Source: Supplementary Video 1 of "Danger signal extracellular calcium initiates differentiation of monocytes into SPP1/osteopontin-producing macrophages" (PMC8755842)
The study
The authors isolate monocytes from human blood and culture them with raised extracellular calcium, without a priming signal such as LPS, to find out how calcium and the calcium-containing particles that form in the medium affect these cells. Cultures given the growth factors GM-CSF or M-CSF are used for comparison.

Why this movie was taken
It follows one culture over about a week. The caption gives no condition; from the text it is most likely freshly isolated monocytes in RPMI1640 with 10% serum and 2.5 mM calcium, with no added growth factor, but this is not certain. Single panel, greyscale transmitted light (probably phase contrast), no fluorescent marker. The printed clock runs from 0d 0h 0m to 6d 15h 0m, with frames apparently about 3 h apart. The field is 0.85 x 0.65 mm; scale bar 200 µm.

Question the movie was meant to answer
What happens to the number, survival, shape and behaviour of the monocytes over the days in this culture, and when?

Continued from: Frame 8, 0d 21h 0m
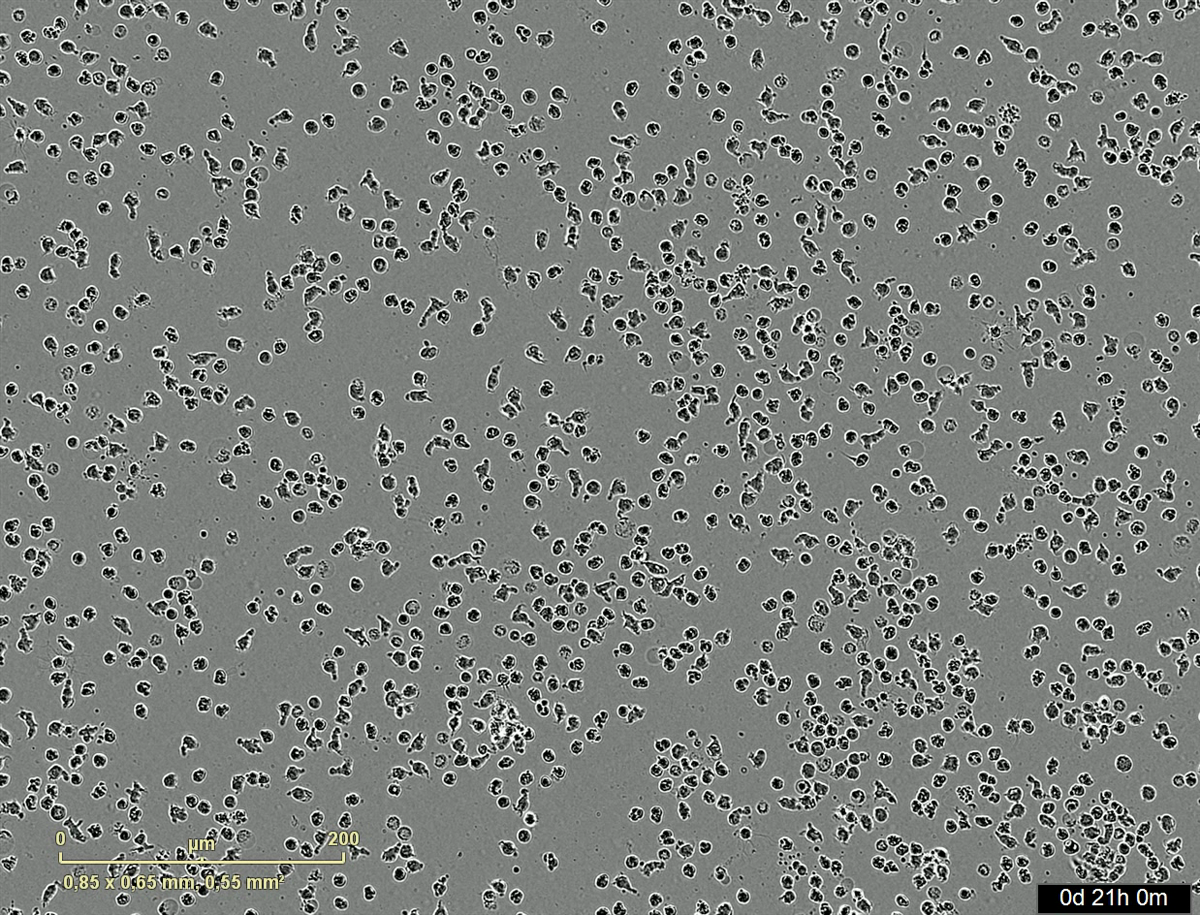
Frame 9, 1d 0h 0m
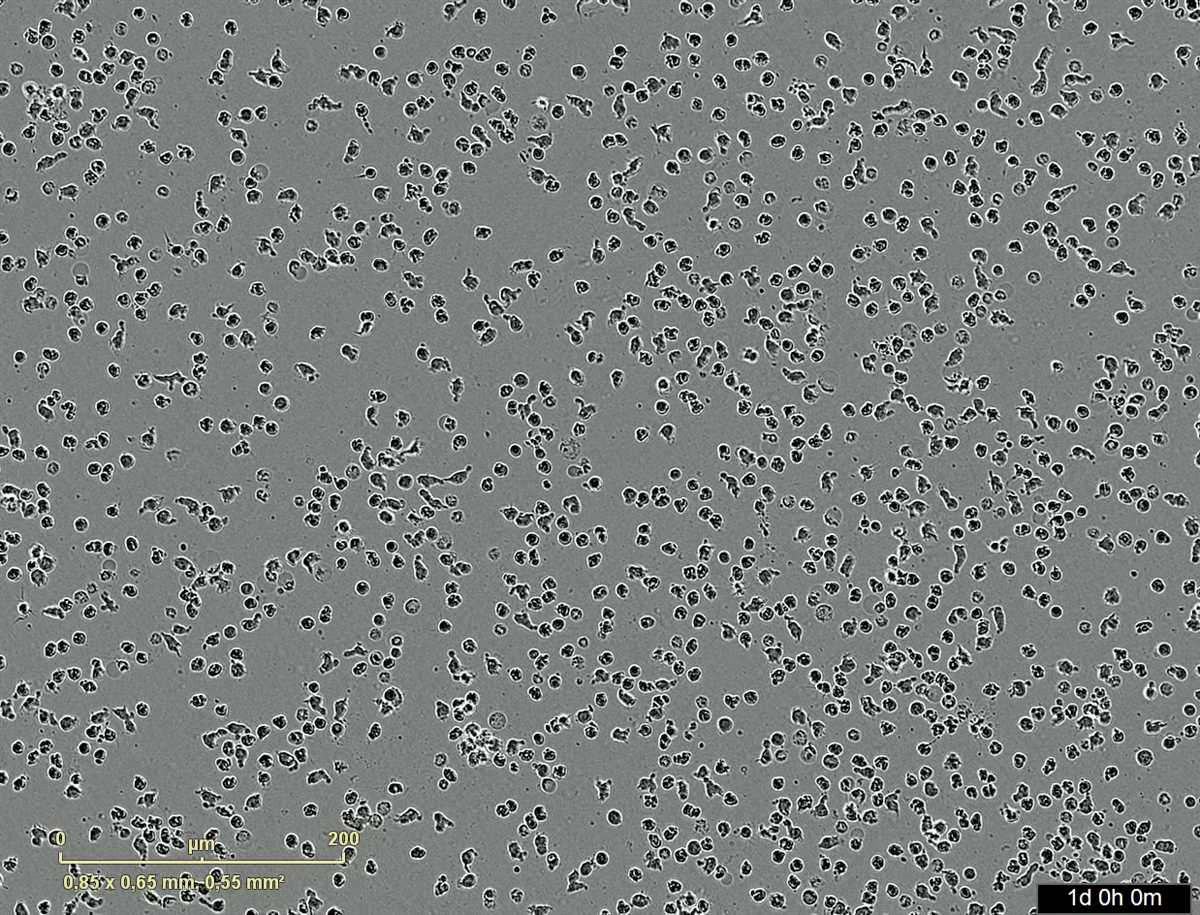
At one day, most monocytes are still alive-looking but uncommitted: compact, round or briefly polarised, at roughly the same density, with no lasting spreading. In other work, unsupported monocytes die over one to several days, so survival to this point does not yet show that calcium, or anything else, is sustaining them.

Aggregation has not advanced. The compact lower-centre cluster persists but is no larger and lies about 25 µm away, so my earlier reading of it as retaining or recruiting cells in place was too firm. The dense lower-right group looks looser, while a small cluster now sits at upper left. Cells that hold still keep their arrangement across the culture, so the layer is not drifting; reversible adhesion among crawling cells fits both changes.

Death continues at a low rate. Smooth, empty balloons and pale, granular cells are scattered among intact neighbours, and one cell right of centre trails a beaded string of fragments, probably apoptotic breakup. The balloons suggest membrane rupture, but whether this is pyroptosis or late apoptosis remains open.

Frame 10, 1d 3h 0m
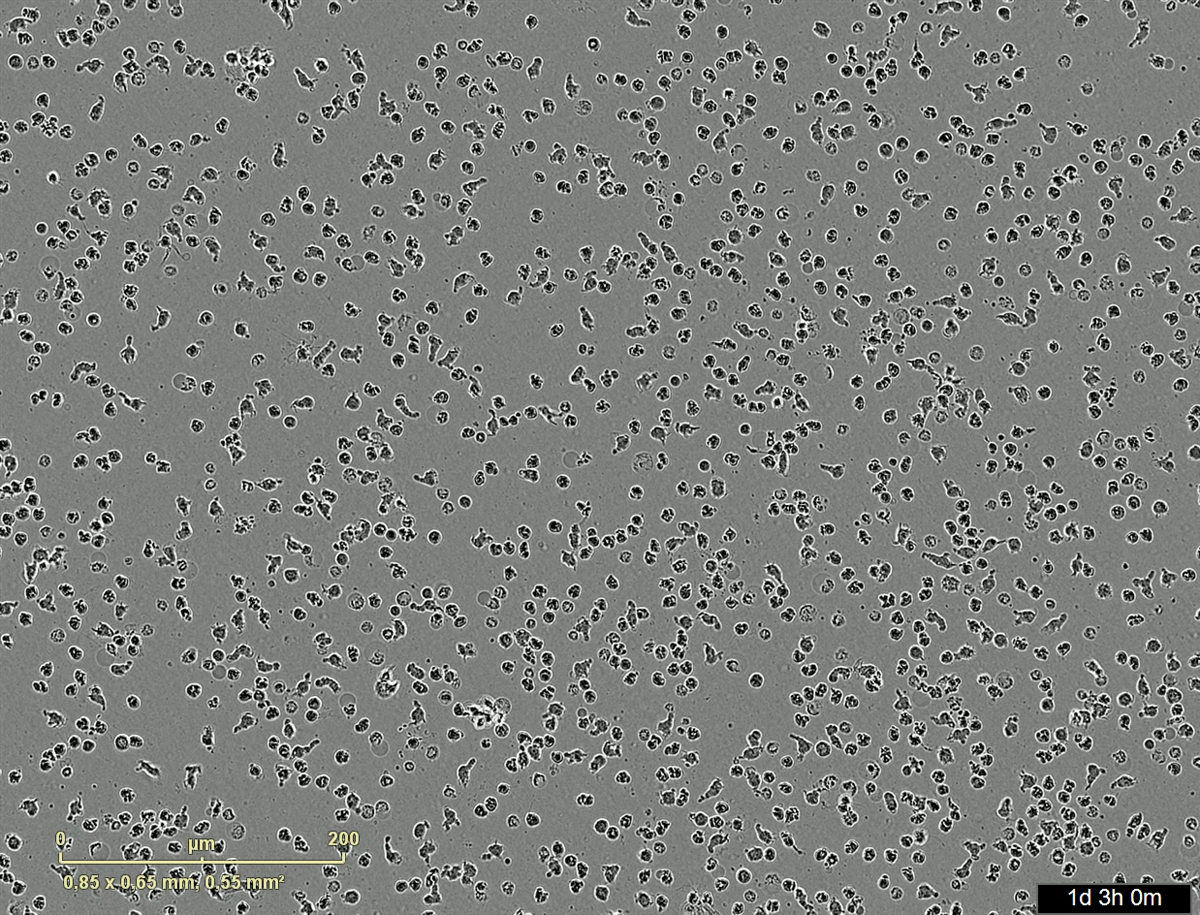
The monocytes are still crawling and changing shape without settling into a spread, differentiated form. Slightly more of them now appear drawn out, including several spindle-shaped cells touching one another right of centre, but they point in different directions and many neighbours remain round. This fits short-lived actin-driven polarisation better than commitment to a macrophage or dendritic-like fate. A few more bodies now hold both place and outline over 3 h, about 6% against 1 to 4% between 3 and 15 h, so part of the population is becoming less active; some of these are probably dead.

Death is progressing slowly in parallel. Empty balloons are a little more widespread, and many compact cells look knobbly, with dark, clumped contents. These could be early apoptotic blebbing and condensation, or ruffling in living cells. Most cells remain intact and overall density is similar, so neither outcome dominates.

Aggregation remains local: a compact cluster persists at lower centre, about 25 µm from the earlier one and probably the same, while another sits at upper left. The layer itself has not moved, so the broader rearrangement comes from individual cells.

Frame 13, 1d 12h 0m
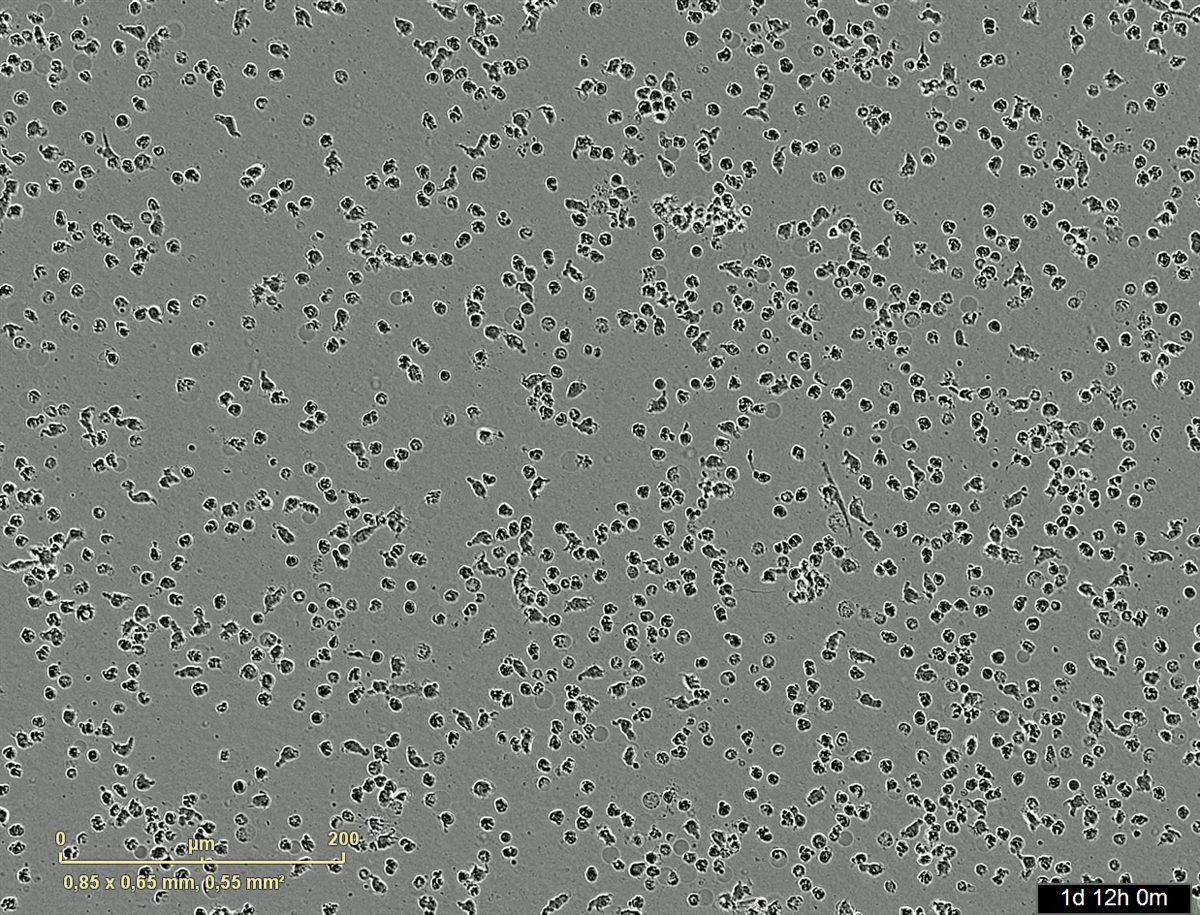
The monocytes remain mostly alive-looking and uncommitted at a day and a half, but their clusters appear mobile in their own right. Over the last 3 h, several balloons, a spindle-shaped cell and a small central group stayed almost in place, while a compact cluster was lost and a similar one appeared about 100 µm away, up and to the right. Transport of the whole layer cannot explain that, here or earlier in the interval, because unmoving bodies keep their arrangement throughout. The cluster either slid over anchored neighbours or broke up and re-formed; reversible adhesion fits both.

Death continues slowly. Several balloons touch small, dark bodies, probably shrunken cells or nuclei whose membrane has swollen away, which favours lytic swelling, by pyroptosis or secondary necrosis, over drifting ghosts.

Round cells predominate, polarised ones persist, and density is similar. One straight, thin structure about 60 µm long, right of centre with cells alongside, is more likely a fibre than a differentiating cell.

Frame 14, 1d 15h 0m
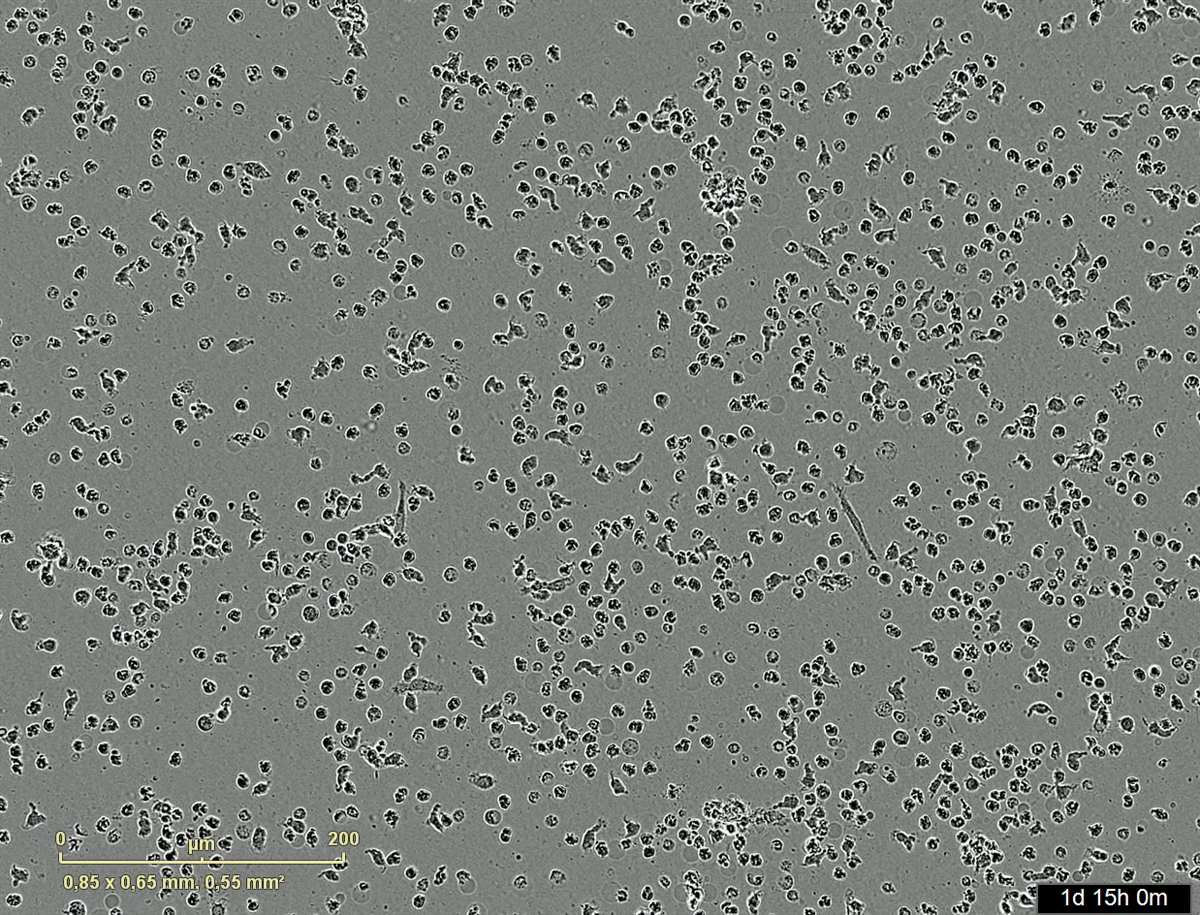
A few monocytes are now probably spreading into long, firmly attached spindles, the first hint of lasting differentiation. The thin structure right of centre is still about 60 µm long but has become wider and granular, with tapered, slightly frayed ends, so my fibre reading now looks wrong: it is more likely a cell, although cell material coating a fibre is possible. A second slender form has appeared left of centre, and a broad, granular spindle below it has held its place since the last frame. Actin and microtubules probably support this stretch along stable integrin contacts, as in elongated macrophages; rare contaminating stromal cells could look similar.

Nearly all other cells remain round or briefly polarised, at similar density. Clusters keep rearranging: the one near the long cell has gone, and a larger, debris-rich one lies toward the bottom. Balloons and a remnant with radiating threads show that death continues slowly.

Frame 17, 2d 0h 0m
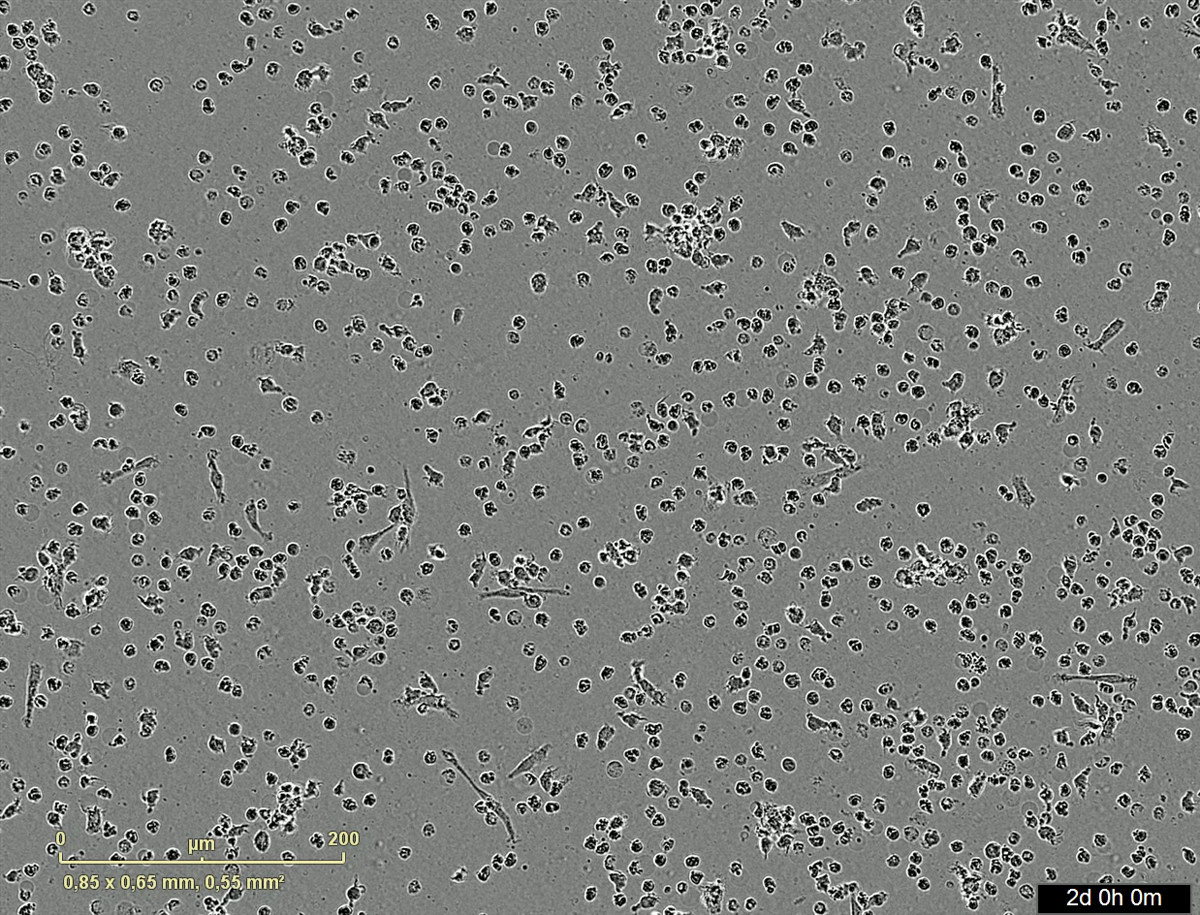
A growing minority of monocytes is now differentiating in shape. Roughly ten or more long, granular spindles, some 60 to 80 µm end to end, are scattered through the culture where only about three were evident 9 h ago. Conversion of existing cells explains this better than division of rare stromal contaminants, which would be too slow. The spindle left of centre has held its place throughout, implying stable adhesion, while the one right of centre swung round and then disappeared in that form, leaving shorter, broader cells nearby. Such remodelling supports a living cell over a fibre. They are probably macrophage-like, but shape alone cannot establish identity.

The round population has begun to fall in earnest: single round cells are down by about an eighth in 9 h, well over 100 cells in view. A handful of new spindles cannot account for that. Some cells are hidden in clusters, since the upper-central one has persisted with only modest displacement and more compact clusters have formed; death and detachment probably explain much of the rest. Balloons and fragments remain, so death accompanies differentiation, but most cells are still round and intact. Calcium's role cannot be isolated here.

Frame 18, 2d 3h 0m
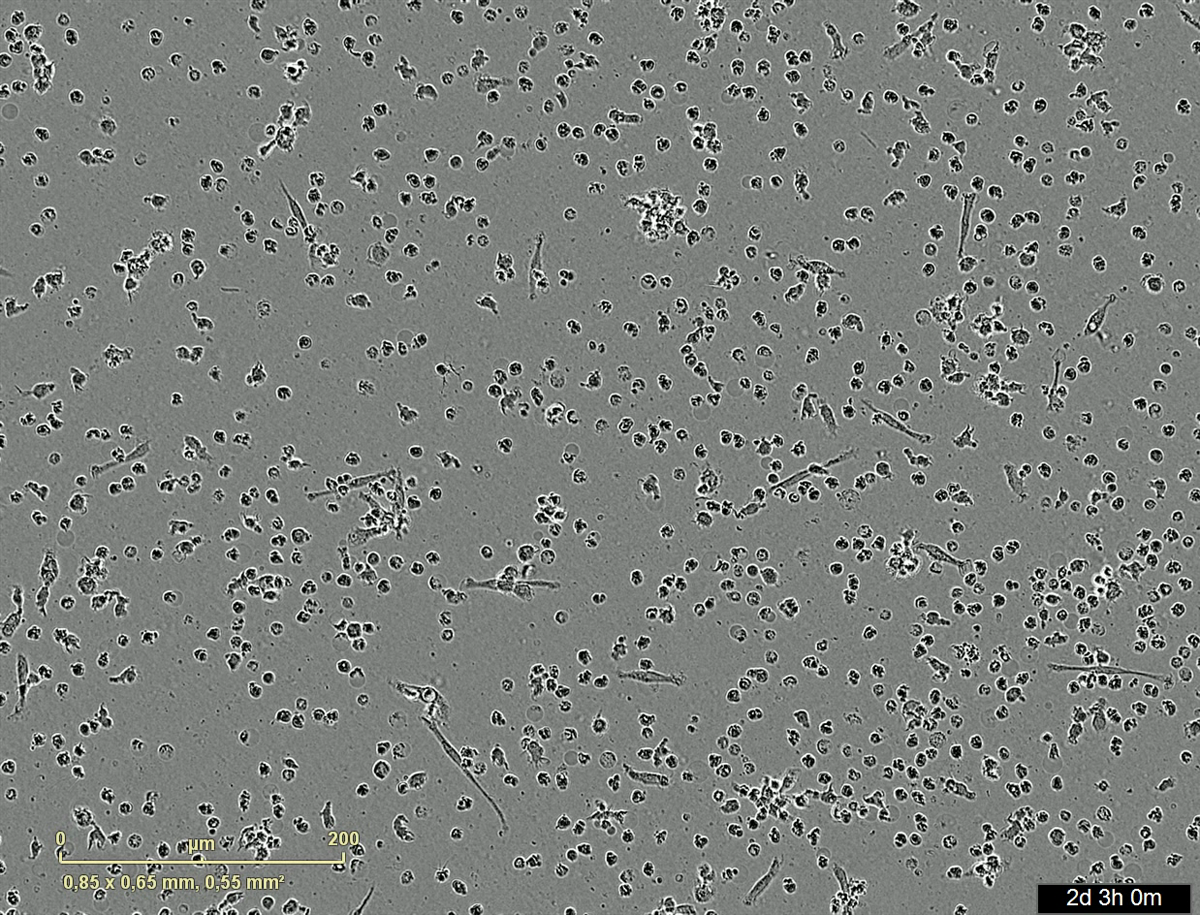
The monocytes' elongation programme is speeding up, both by cells newly stretching and by existing spindles growing longer. The spindle at lower right has extended from about 60 to 90 µm while staying in place, and the one at lower centre now reaches roughly 100 µm, although two cells joined end to end could look similar. Several new spindles lie right of centre, where mostly short, irregular cells were before. Tapered ends and a thicker middle, probably holding the nucleus, favour living cells pulled out between adhesions, perhaps with microtubules supporting the length. Because they point in different directions, flow alignment is unlikely.

Some spindles abut compact clusters, so cells may be spreading out of them or crawling along them; neither is traced. The upper-central cluster has tightened and shifted only about 25 µm, supporting durable cohesion.

Round cells still predominate but are a few per cent fewer again, by more than the new spindles add. Balloons and fragments show no surge, so visible debris probably understates the cells being lost.

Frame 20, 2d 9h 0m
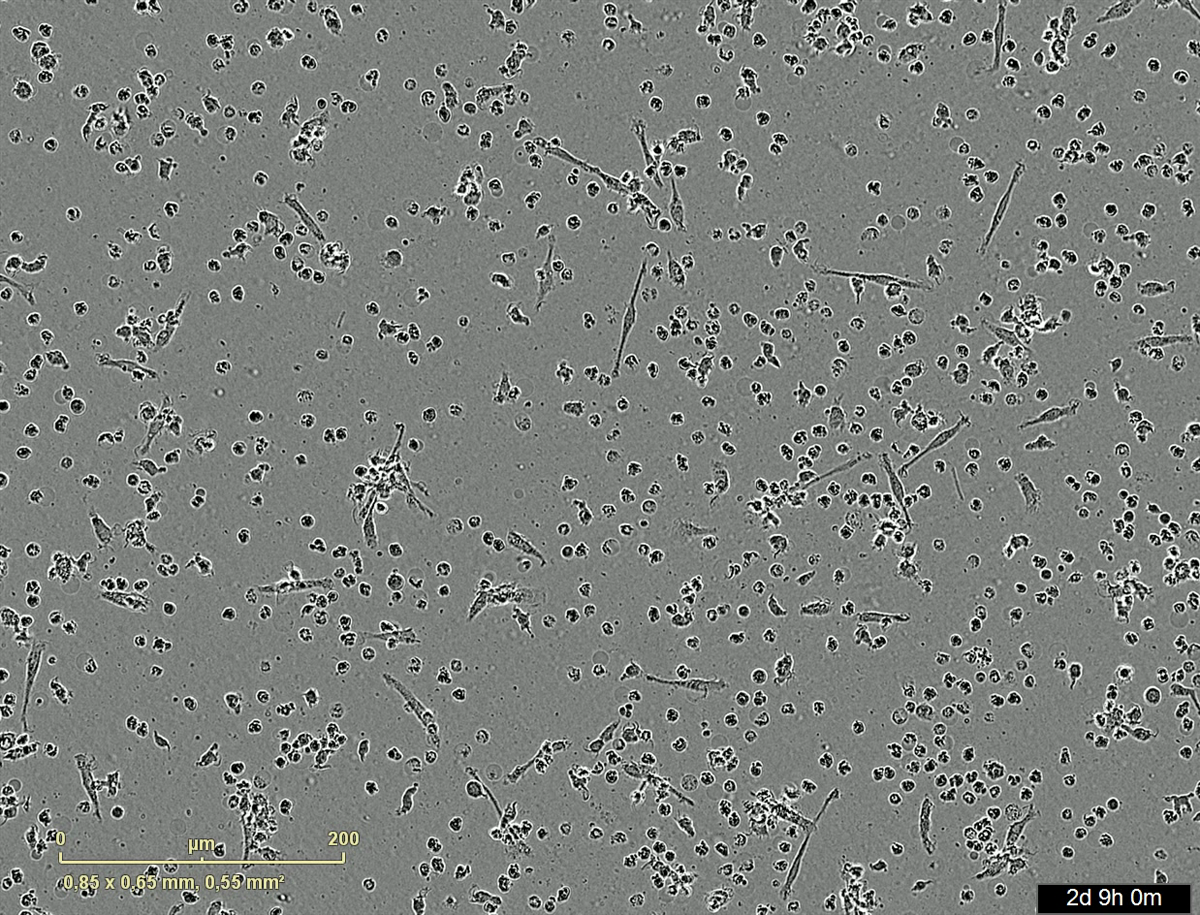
The elongated monocytes are increasing in number, but their shape and grip are dynamic. Perhaps two dozen spindles are now present, several 80 to 90 µm long with a thicker middle, probably around the nucleus. Yet the long lower-right spindle, still in place 3 h ago, is gone, and the 100 µm form at lower centre resolved into two neighbouring spindles, leaving one clear spindle of about 60 µm. My last note therefore made elongation too one-way: these cells probably extend, retract and relocate by making and releasing integrin adhesions.

Aggregates now appear linked to this programme. The upper-central cluster loosened and long cells occupy its site, so its cohesion was less durable than I suggested. The left-central group instead compacted, then acquired radiating spindles. Cells may be spreading out of clusters, perhaps helped by contact or local signals, though incoming spindles could look the same.

Round cells still predominate, but they are falling faster than spindles rise: down by an eighth to a sixth in 6 h, and about a third or more below the one-day level. Balloons and fragments show no surge, so much of the loss probably comes from dead cells that detach or are cleared.

